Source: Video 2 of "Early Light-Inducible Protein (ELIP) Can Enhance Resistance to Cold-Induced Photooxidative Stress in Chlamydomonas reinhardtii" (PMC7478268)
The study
The authors ask what ELIP3, an early light-inducible protein, does under cold and light stress. They made strains with raised (overexpression, OX) or lowered (RNAi knockdown) ELIP3 expression from wild-type strain CC-125.

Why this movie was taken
To record the swimming of one strain, most likely OX, in light from one direction (50 µmol photons per square metre per second, 23°C); a companion movie shows a knockdown strain. It appears to be an ordinary colour transmitted-light view, single panel, with no fluorescent marker described. The last frame carries the label "Light →", absent from the first; whether the arrow shows the direction the light travels or the side of the lamp is not stated. No clock, frame interval or scale bar is given.

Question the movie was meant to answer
Do the cells move in a particular direction relative to the light, and if so, which?

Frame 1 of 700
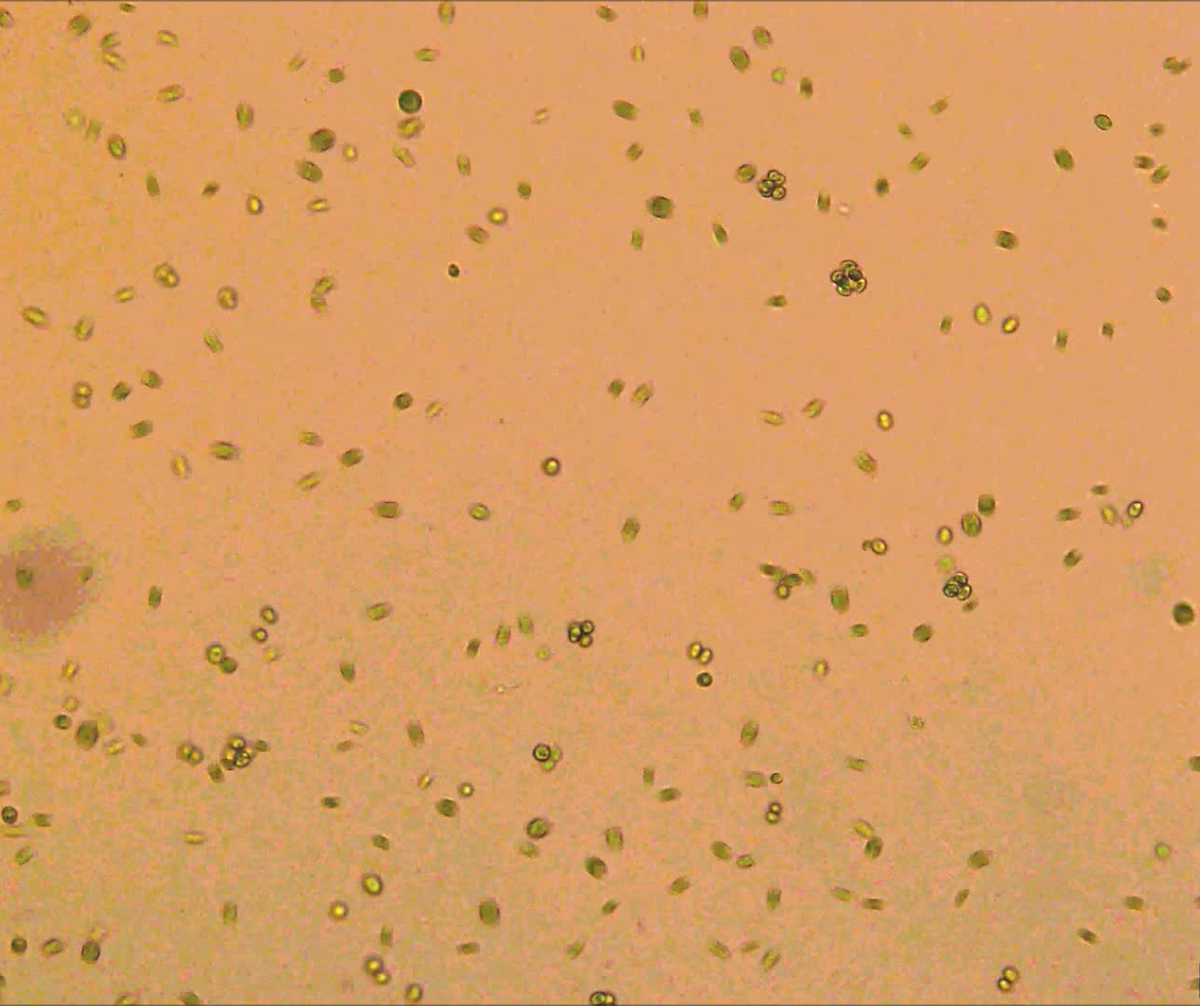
Each green body is a single Chlamydomonas cell, its colour coming from the chlorophyll of one cup-shaped chloroplast. In this species two anterior flagella, too thin to resolve here, pull the cell forward in a breaststroke while it rolls about its long axis. The rolling sweeps an eyespot on the cell's side around like a scanning antenna: channelrhodopsins there sense the changing light, and the resulting calcium signals adjust the two flagella unequally, steering the cell toward or away from the source. Which way it turns depends on light intensity, redox state and photosynthetic activity. ELIP3 belongs to a family of thylakoid proteins thought to protect against excess light, so altered expression could plausibly shift that choice indirectly. The test is whether this strain, probably the overexpressor, travels in a consistent direction in one-sided light.

At this moment the population looks motile but not aligned. Many cells are drawn out into short smears, as expected if they swam during the exposure, and these point along many different axes; a smear gives the axis of travel, not its sense. The sharply outlined groups of about four to eight cells are probably daughters still held together after division, not swimming appreciably. No light label is shown, so directional lighting may not have begun.

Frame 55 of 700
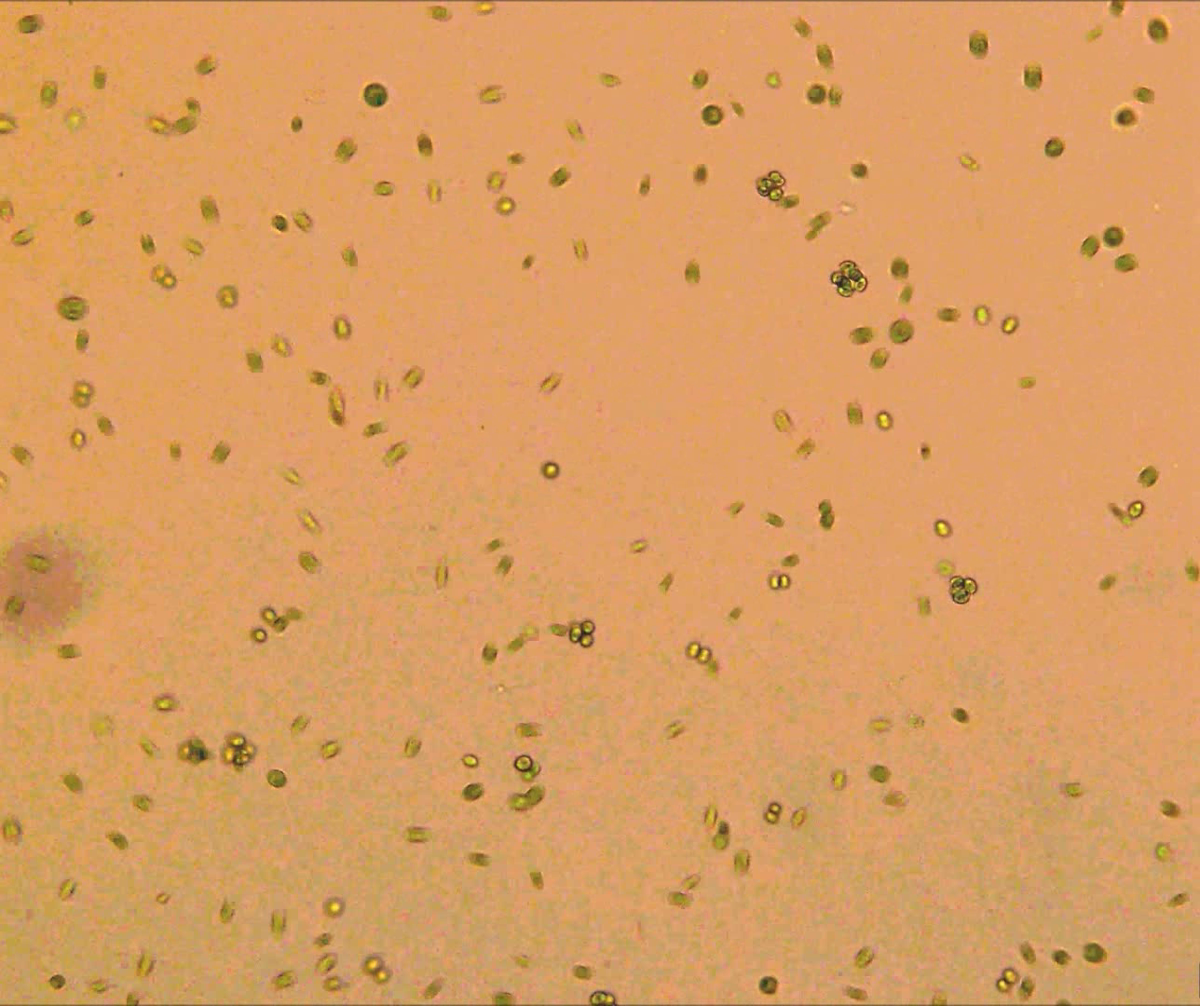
The free swimmers have thoroughly redistributed themselves, so flagellar propulsion is active, but their movement still looks unaligned. Smears continue to point along many axes, and no side of the field has clearly gained or lost cells. Swimmers cannot be matched confidently across these gaps, so a weak net bias could be missed.

The non-swimmers act as an internal control: most cell groups, and several sharply outlined single or paired cells, hold their places while others pass them. Bulk flow or stage drift is therefore not carrying the population. These cells are probably settled on the glass or lack working flagella; in this species, daughters still inside the mother wall cannot swim off. One group of four shifts and turns slightly, and a large round cell creeps slowly, perhaps through weak beating or jostling by neighbours.

Either the directional light is not on yet, or the cells have not responded to it; this interval cannot distinguish these.

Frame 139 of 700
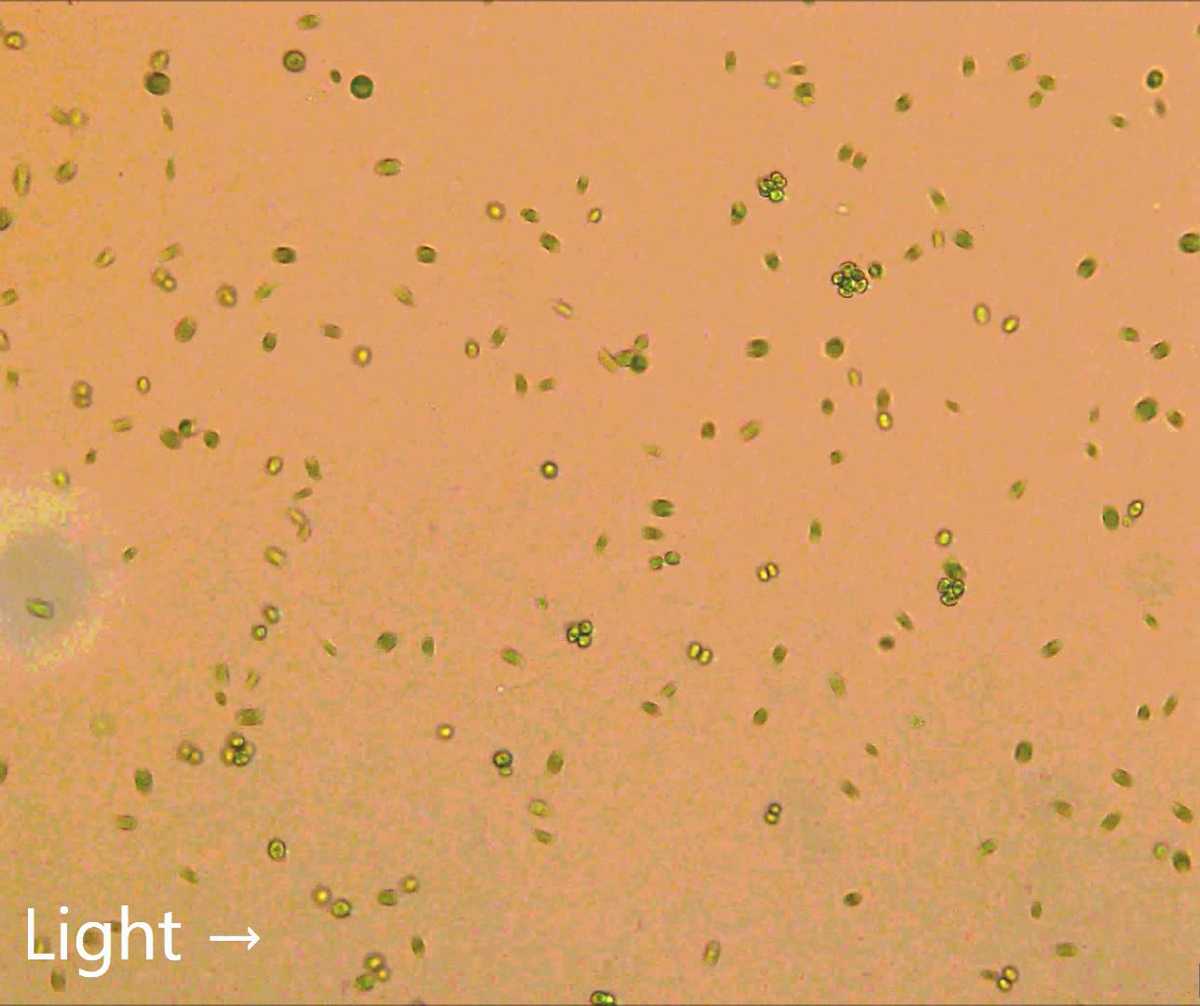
The swimmers start with a mild lean toward the arrow's head side, and the directional lamp then comes on without yet turning them. Before the lamp, followed path segments run headward about twice as often as tailward (83 against 43, with 100 across the axis). The unlit baseline is therefore not perfectly random. Headward cells are no faster than tailward ones and most settled groups stay fixed, so a current is an unlikely cause; the cells may be answering uneven viewing light or another weak cue.

The label appears at frame 115, and at about frame 121 the background shading jumps and settled cells look greener, so the lamp probably switched on there. In the roughly 20 frames that follow, the headward lean fades but no tailward heading has formed.

Cells that can be followed across the switch slow by about 8% for a dozen frames and then recover. This may be a faint trace of the flagellar photoshock response, in which cells stop or briefly swim backward (PMC8309459), but no population-wide stop is seen. Most settled groups hold their places.

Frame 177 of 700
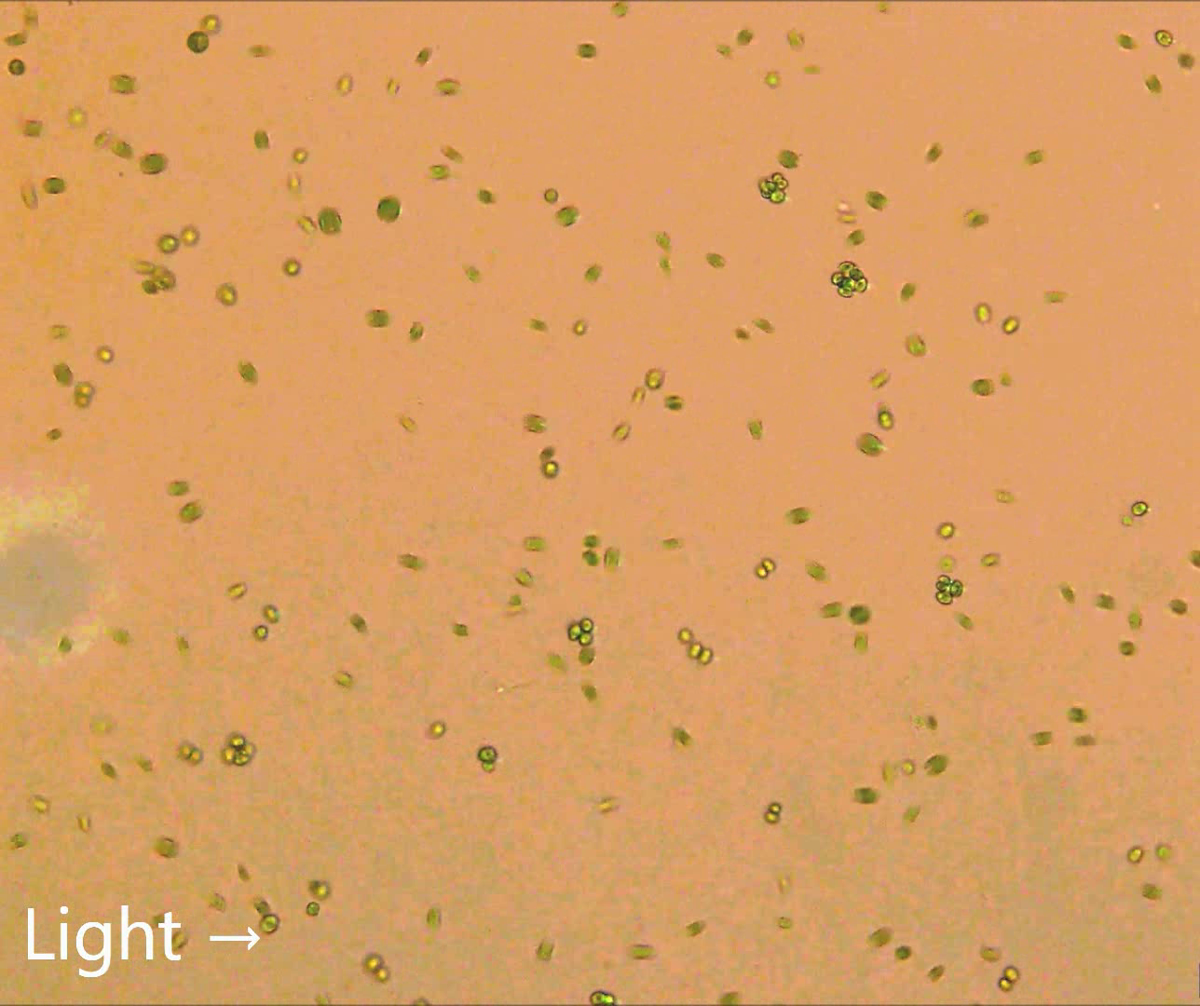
The swimmers are turning: within this interval their slight headward lean disappears and a tailward heading replaces it. The balance is about even by roughly frame 145, some 25 frames after the lamp. About two-thirds of cells move tailward in the 160s, and around four-fifths by the end. Cells followed through the turn curve toward the arrow's tail side on average, so individuals are reorienting; the change is not just one set of cells replacing another.

This is the expected signature of eyespot steering. As each cell rolls, light striking the eyespot side alternates, and the two flagella answer unequally, so the path bends a little with each roll. In other work, single Chlamydomonas cells reorient with a time constant of about one second (PMC7616094), which fits a turn spread over several rolls and not an instant switch.

Swimming speed stays at its earlier level, so the cells change course without losing propulsion. Cell numbers near the arrow's head and tail remain similar, because turning precedes any redistribution. Most settled groups stay put, and a current would not bend individual paths in this way.

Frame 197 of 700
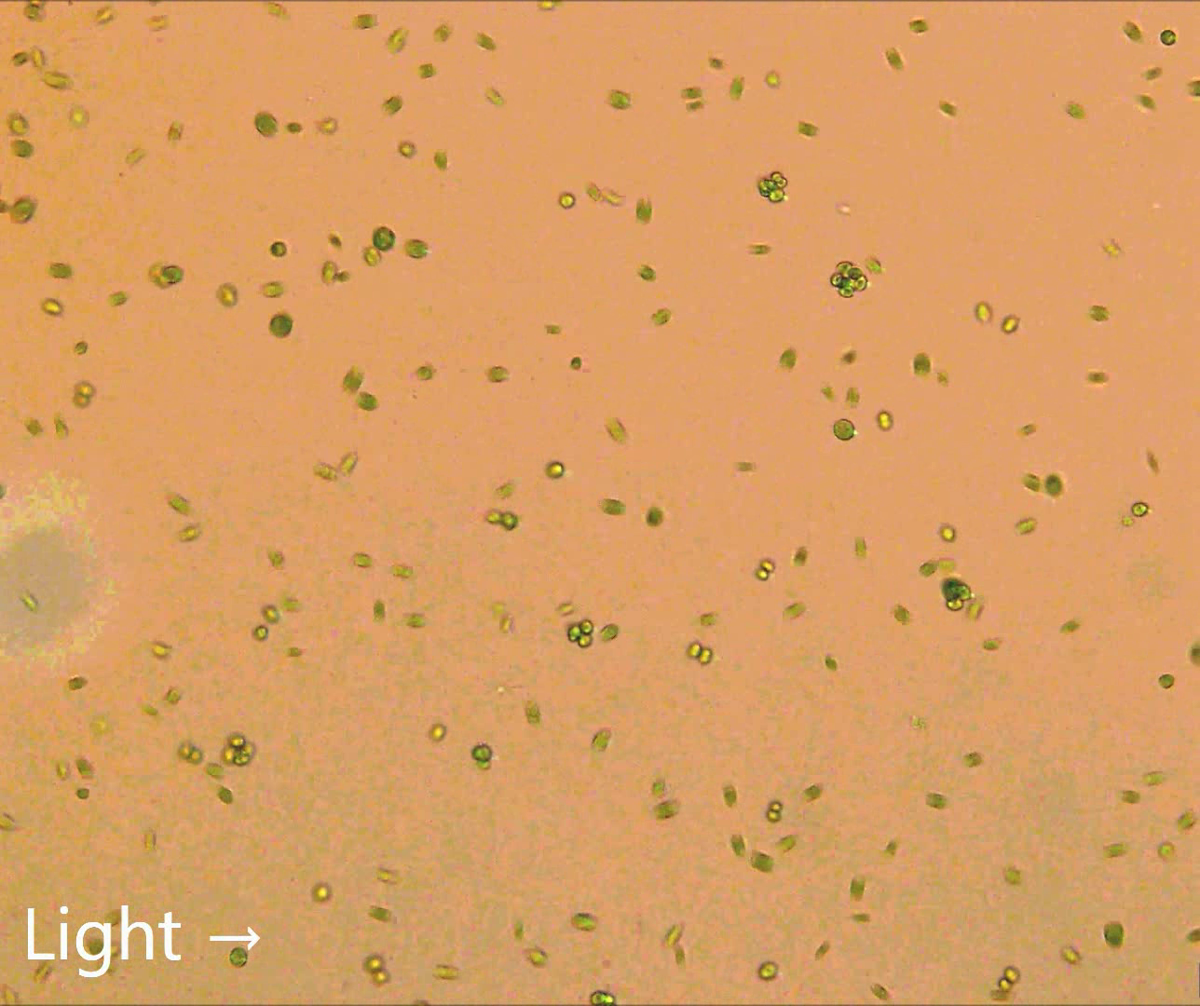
The swimmers now share a heading toward the arrow's tail side, so one-sided light is steering the population as a whole. Of 77 path segments that can be followed, 51 run tailward within 45 degrees of the light axis, 24 run mostly across it, and only 2 run headward. Small and medium cells are at least as well aligned as large ones, so the response is not a peculiarity of the easily seen cells.

A few large cells remain poor guides to the rest. One swims obliquely tailward across the upper field, while its neighbour wanders slightly headward and across the axis. Large cells are on average less aligned at this stage; cells near division may steer more slowly, though that is a guess.

The alignment is steering and not transport: settled groups keep their places, and swimming speed is unchanged. Eyespot signals are probably now biasing the two flagella with the same sign in most cells. Cell numbers on the two sides remain similar because swimmers leave at the tail edge as others enter from the head side.

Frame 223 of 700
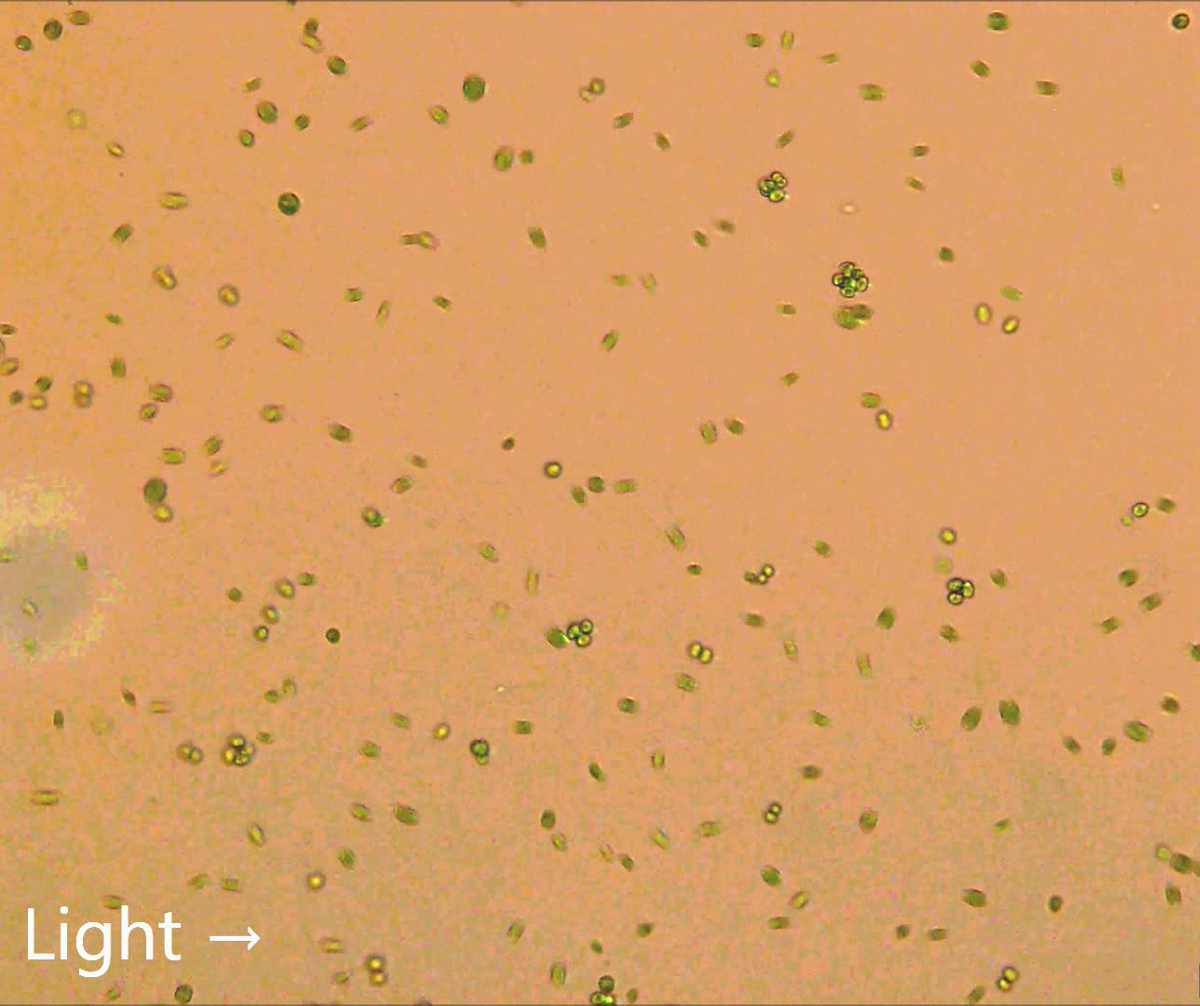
The swimmers hold the tailward heading and it no longer strengthens quickly, so the turn that followed the lamp is largely complete. Of 88 followed path segments, 52 run tailward, 33 mostly across the axis and only 3 headward. Nearly nine in ten have some tailward component.

The spread that remains is considerable. Chlamydomonas swims on a helical path and its eyespot signal fades as the axis lines up with the light, so some scatter around the heading is expected. Large cells are again the loosest: one runs obliquely tailward to near the tail edge, while another crosses the axis and edges headward. Their divergence should not be taken for the population, since most small and medium swimmers agree.

Speed is unchanged and most settled groups stay in place, so flagellar steering explains the common heading better than flow. The tail third holds somewhat more free cells than the head third, but no more than at the start. In an open field this is no surprise, because aligned cells pass through and keep going.

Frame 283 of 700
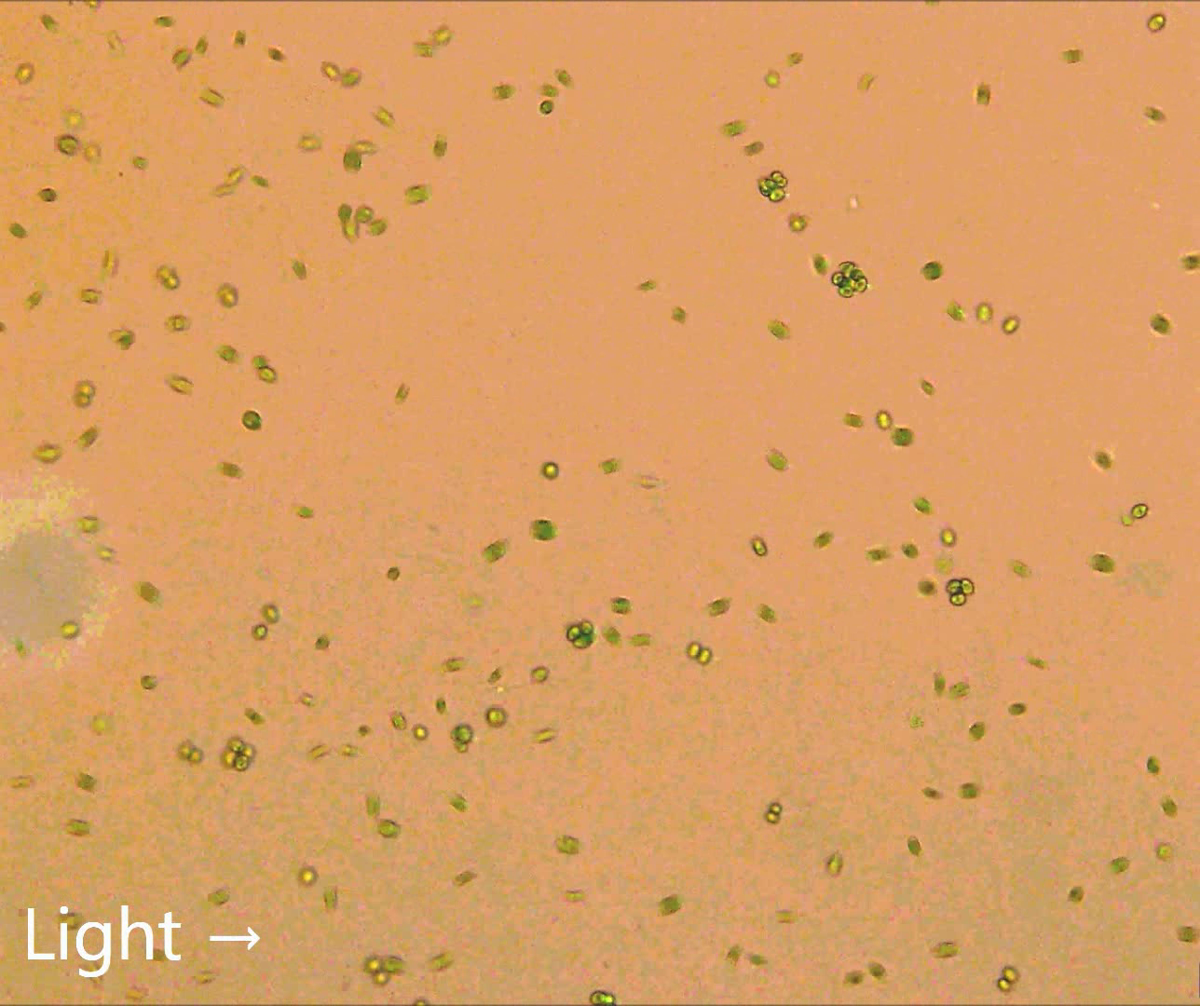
The swimmers run steadily toward the arrow's tail side and reach about their tightest alignment so far. Of 187 followed path segments, 125 lie within 45 degrees of the light axis pointing tailward, 56 cross it, and 6 point headward. One large cell shows the behaviour well, swimming obliquely tailward from the head side and covering about two-fifths of the field within the interval.

The heading is shared by small, medium and large cells alike, so eyespot signals are probably setting the flagellar balance with one sign in most of the population. The few cells that cross the axis or go headward may be turning, out of plane, or weakly responsive.

The lit cells travel through the field: many more cross any line tailward than headward, and about as many enter near the head edge as leave near the tail edge. The total number of free cells has begun to fall slightly. Settled groups hold still, so flow is unlikely. If the arrow shows the light's direction of travel, this is positive phototaxis; if it points to the lamp, it is negative.

